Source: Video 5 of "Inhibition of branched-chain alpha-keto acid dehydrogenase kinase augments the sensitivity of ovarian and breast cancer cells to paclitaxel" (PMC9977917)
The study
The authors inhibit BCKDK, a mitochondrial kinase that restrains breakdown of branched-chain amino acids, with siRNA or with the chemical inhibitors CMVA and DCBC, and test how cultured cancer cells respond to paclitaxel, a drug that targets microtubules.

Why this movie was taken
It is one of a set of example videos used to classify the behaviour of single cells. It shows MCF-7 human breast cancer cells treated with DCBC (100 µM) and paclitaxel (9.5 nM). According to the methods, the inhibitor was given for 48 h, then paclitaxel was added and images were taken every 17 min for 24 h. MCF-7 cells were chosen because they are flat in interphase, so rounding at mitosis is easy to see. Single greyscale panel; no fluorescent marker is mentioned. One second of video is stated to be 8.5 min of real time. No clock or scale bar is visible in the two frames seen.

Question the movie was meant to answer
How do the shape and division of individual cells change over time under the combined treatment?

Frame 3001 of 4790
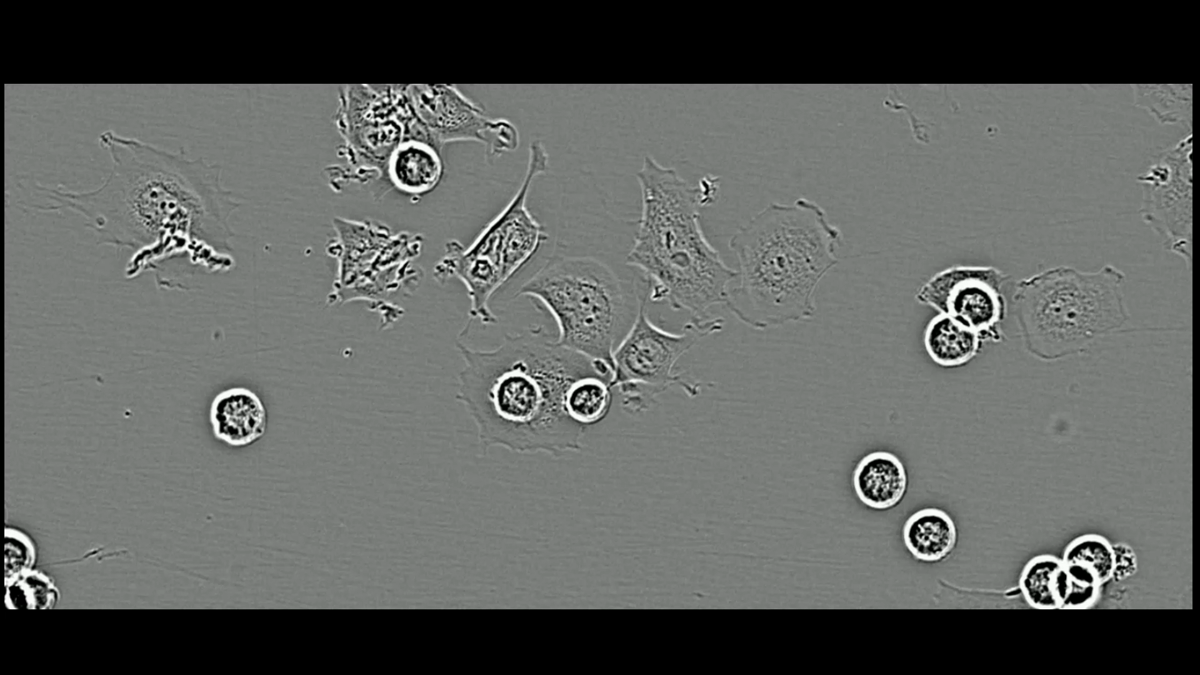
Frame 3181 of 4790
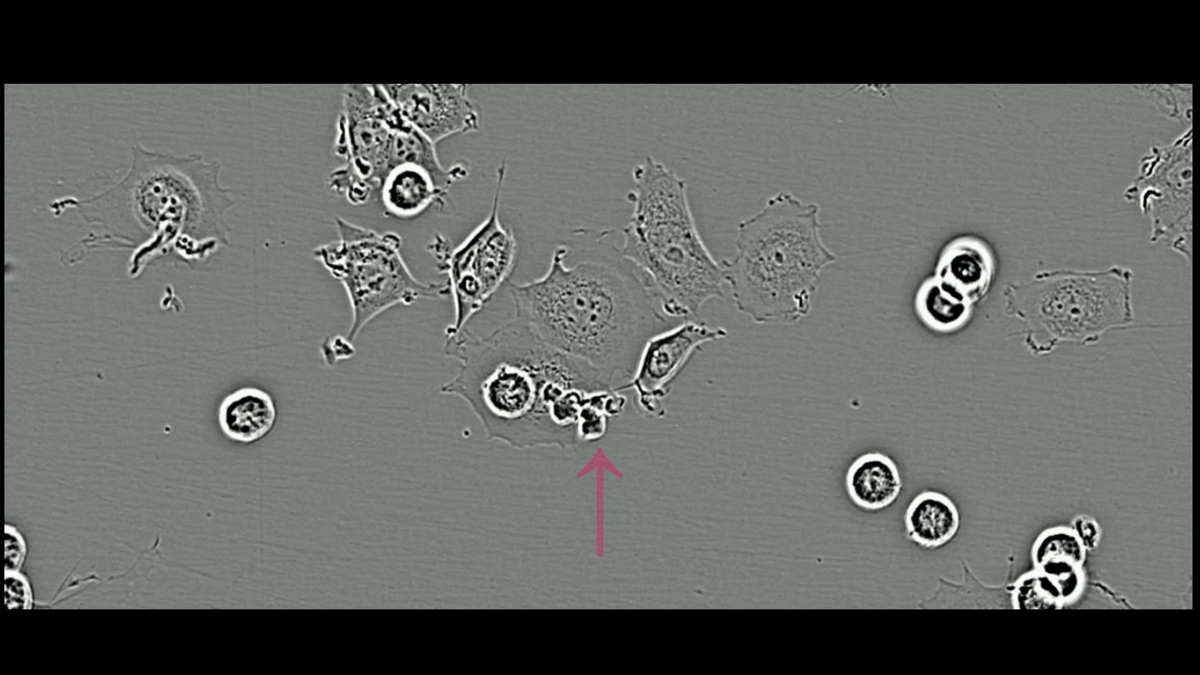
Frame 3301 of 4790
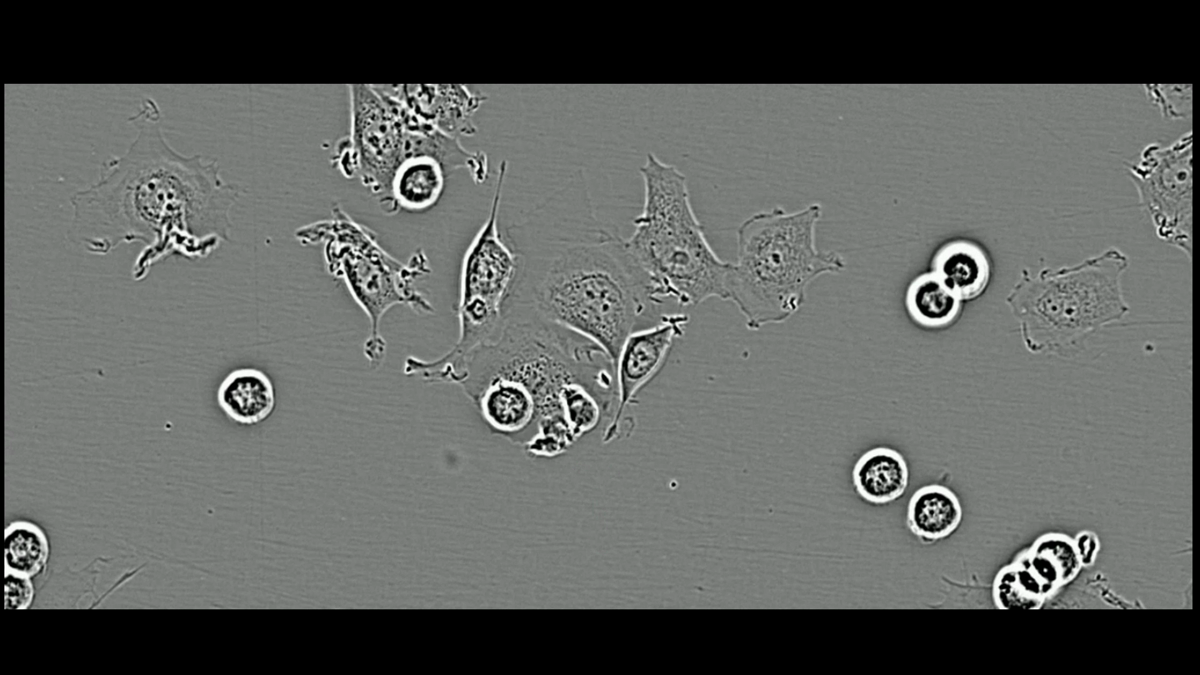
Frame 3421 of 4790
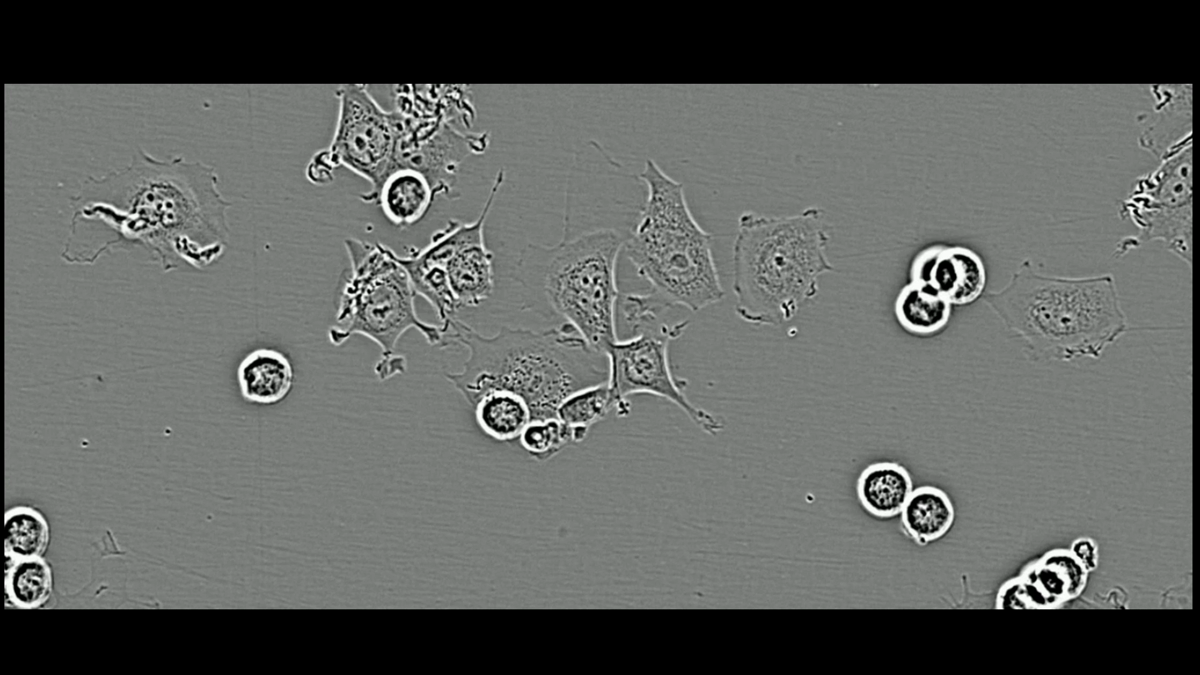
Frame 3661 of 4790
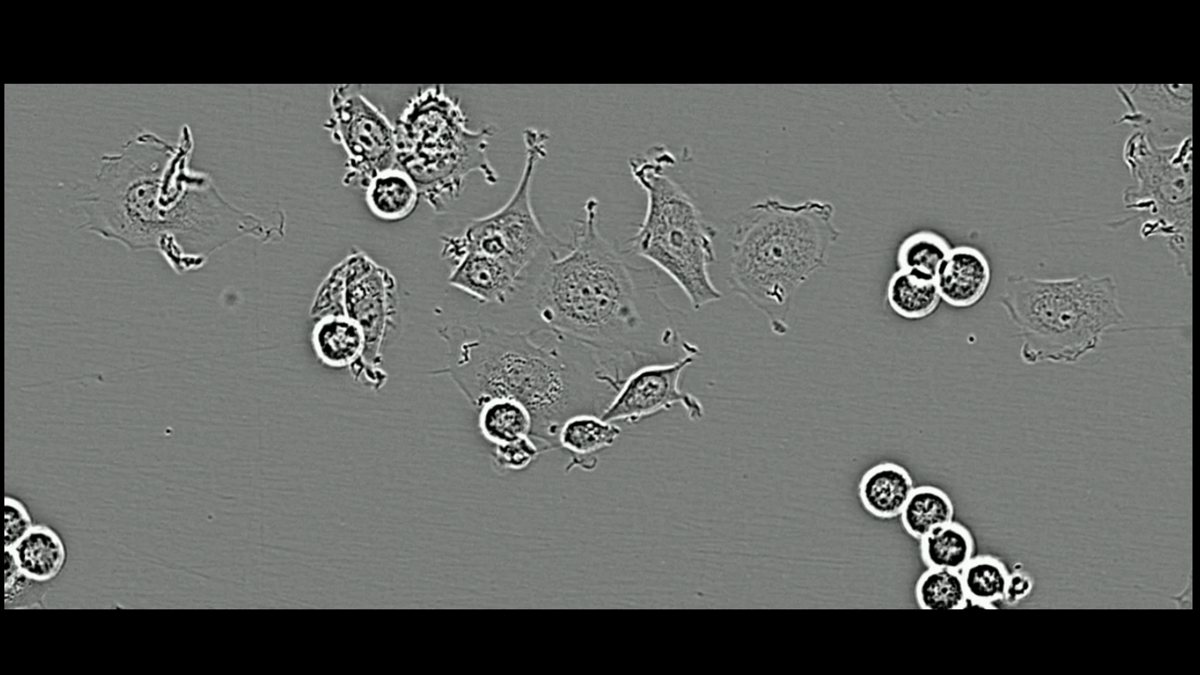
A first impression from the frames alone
A migrating neighbour's contact tracks the first cell's division and its reversal. Seen: the spindle-shaped cell reaches the first ball around frames 2980-3001, and the ball is irregular by 3115 after about 12 h round. The product nearest that neighbour is drawn out and thinly joined to it at 3657-3781. By 3901 that contact is broken and the two products are one knobbly body. Known: traction between post-mitotic cells helps complete division, and an uncut bridge can regress. Inference: neighbour traction may have helped hold the products apart, with recoil when it was lost. The contact may even have influenced the timing of exit. This is one cell, so coincidence is quite possible; autonomous exit and autonomous regression are the simpler readings.

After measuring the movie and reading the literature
Neighbour contact does not track division reversal
One drug-arrested breast cancer cell split and then seemed to come back together while a crawling neighbour touched it on and off, but the halves stayed apart when the neighbour let go and closed up while it was attached, so the timing does not show the neighbour holding them apart.

The test that would settle cause, reversal rates with and without an attached neighbour, cannot be run: the movies opened hold only two labelled reversals. What follows concerns one MCF-7 cell and one neighbour.

The question is whether a crawling neighbour's grip shaped an arrested cell's attempt to divide and its return to one body. Real images are 17 min apart. The first reader's scenes are there: the cell rounds at image 9, becomes irregular at image 51, 11.9 h later, breaks into lobes, resolves into two products, and is one knobbly body at image 64. A spindle-shaped neighbour touches the ball just before exit and is joined to the near product by a thin neck just before the end.

The stills hide the comings and goings. The neighbour approached twice before exit; after the first approach, at images 40-41, the cell stayed round until image 51. After division, contact was clearly lost once, at image 59: the neighbour was 58 px away and the products remained 66 px apart. Contact resumed, and over images 60-63 the products closed from 78 to 38 px in three of three steps, with the far product doing most of the moving. Hand-placed points agree on this order. Tension holding the halves apart predicts the reverse. Against my reading, separation peaks just after recontact, contact does precede exit, and the last detachment shares an interval with the single-body image.

In the MDA-MB-468 reversal movie no third cell is visibly attached from the arrowed bridge to the single ball, though its products lay beside a flat cluster earlier, and the final ball looks no larger than one product. In the MCF-7 mitosis movie a ball divides with no flat neighbour attached. A second ball resting on the same flat cell is round in five of five frames checked, images 44-68.

The paper already reports the event: reversed cytokinesis in about 15% of cells, 13 of 100 in the fate map by my count, and exit after about 12 h; it also appears in 4 of 100 paclitaxel-only cells. The nearest mechanism paper opened concerns sisters pulling on their own bridge (PMC5823655), not a third cell.

I conclude that coincidental, intermittent contact around an autonomous exit and failed division is most likely (about 80%; autonomy is inferred). A trigger or anchor role is not excluded. Whether the final body is truly fused or a blebbing, dying cell is open: a lobe protrudes again later and nothing marks membrane or DNA.

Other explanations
1. Neighbour tension holds products apart, with recoil on loss (about 4%). FOR: neck at raw 63, loss by raw 64, peak separation of 78 px just after recontact. AGAINST: no closing at raw 59 with the neighbour 58 px off; closing from 78 to 38 px before contact was lost; mostly L moved.

2. Contact triggers exit (about 7%). FOR: touch at raw 48-50, exit at raw 51. AGAINST: 1 of 2 approaches had no effect; duration near the paper's mean; unattached cells also divide.

3. Neighbour anchors R while L is drawn in, the opposite sign to the claim (about 5%). FOR: order at raw 61-63. AGAINST: one cell; no anchor seen in MOESM13.

4. Imaging artefact or other (about 4%). AGAINST: whole-frame registration gives under 1 px cumulative shift at raw 54-64, jumps are regular.

Separate question, compatible with any of these: the end body may be overlapping lobes of a blebbing or dying cell, not one fused cell (about 25%). FOR: several lobes at raw 52-53, knobbly body later, lobe protruding at raw 70, 75 and 77. AGAINST: authors label it reversed cytokinesis.

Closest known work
PMC9977917 (source, opened): same movie and event; no neighbour analysis in what was read.
PMC5823655 (opened passages), nearest on mechanism: traction from the sisters' own migration ruptures the bridge in re-plated fibroblasts, and regression occurs only if cytokinesis has not reached late stages. Differs: pull is by sisters, not a third cell; no paclitaxel.
PMC9730121 (review, opened passages): bridge tension can delay abscission, traction can rupture bridges; neighbour effects on furrow ingression have begun to be studied.
PMC6702736 (opened passages): septin holds an uncut bridge, with later regression to binucleate cells. Differs: suspended fibroblasts.
PMC6721694 (search opening only): MCF-7 slippage, cytokinesis failure and fusion after heat.
Left as new: nothing established. A third cell controlling reversal was not found in 6 title-and-abstract searches, but the movie does not show it either.

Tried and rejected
First automatic segmentation failed because hole-filling with the black border swallowed the frame; its automatic separations were discarded and redone on a crop with the arrow masked. A contact-versus-fate count over all balls was attempted on six full frames but balls drift, cluster and leave the field, so identities could not be kept except for the second ball on the granular cell. MOESM3 and MOESM4 were seen only as overview sheets, with no countable reversal of clear contact status.

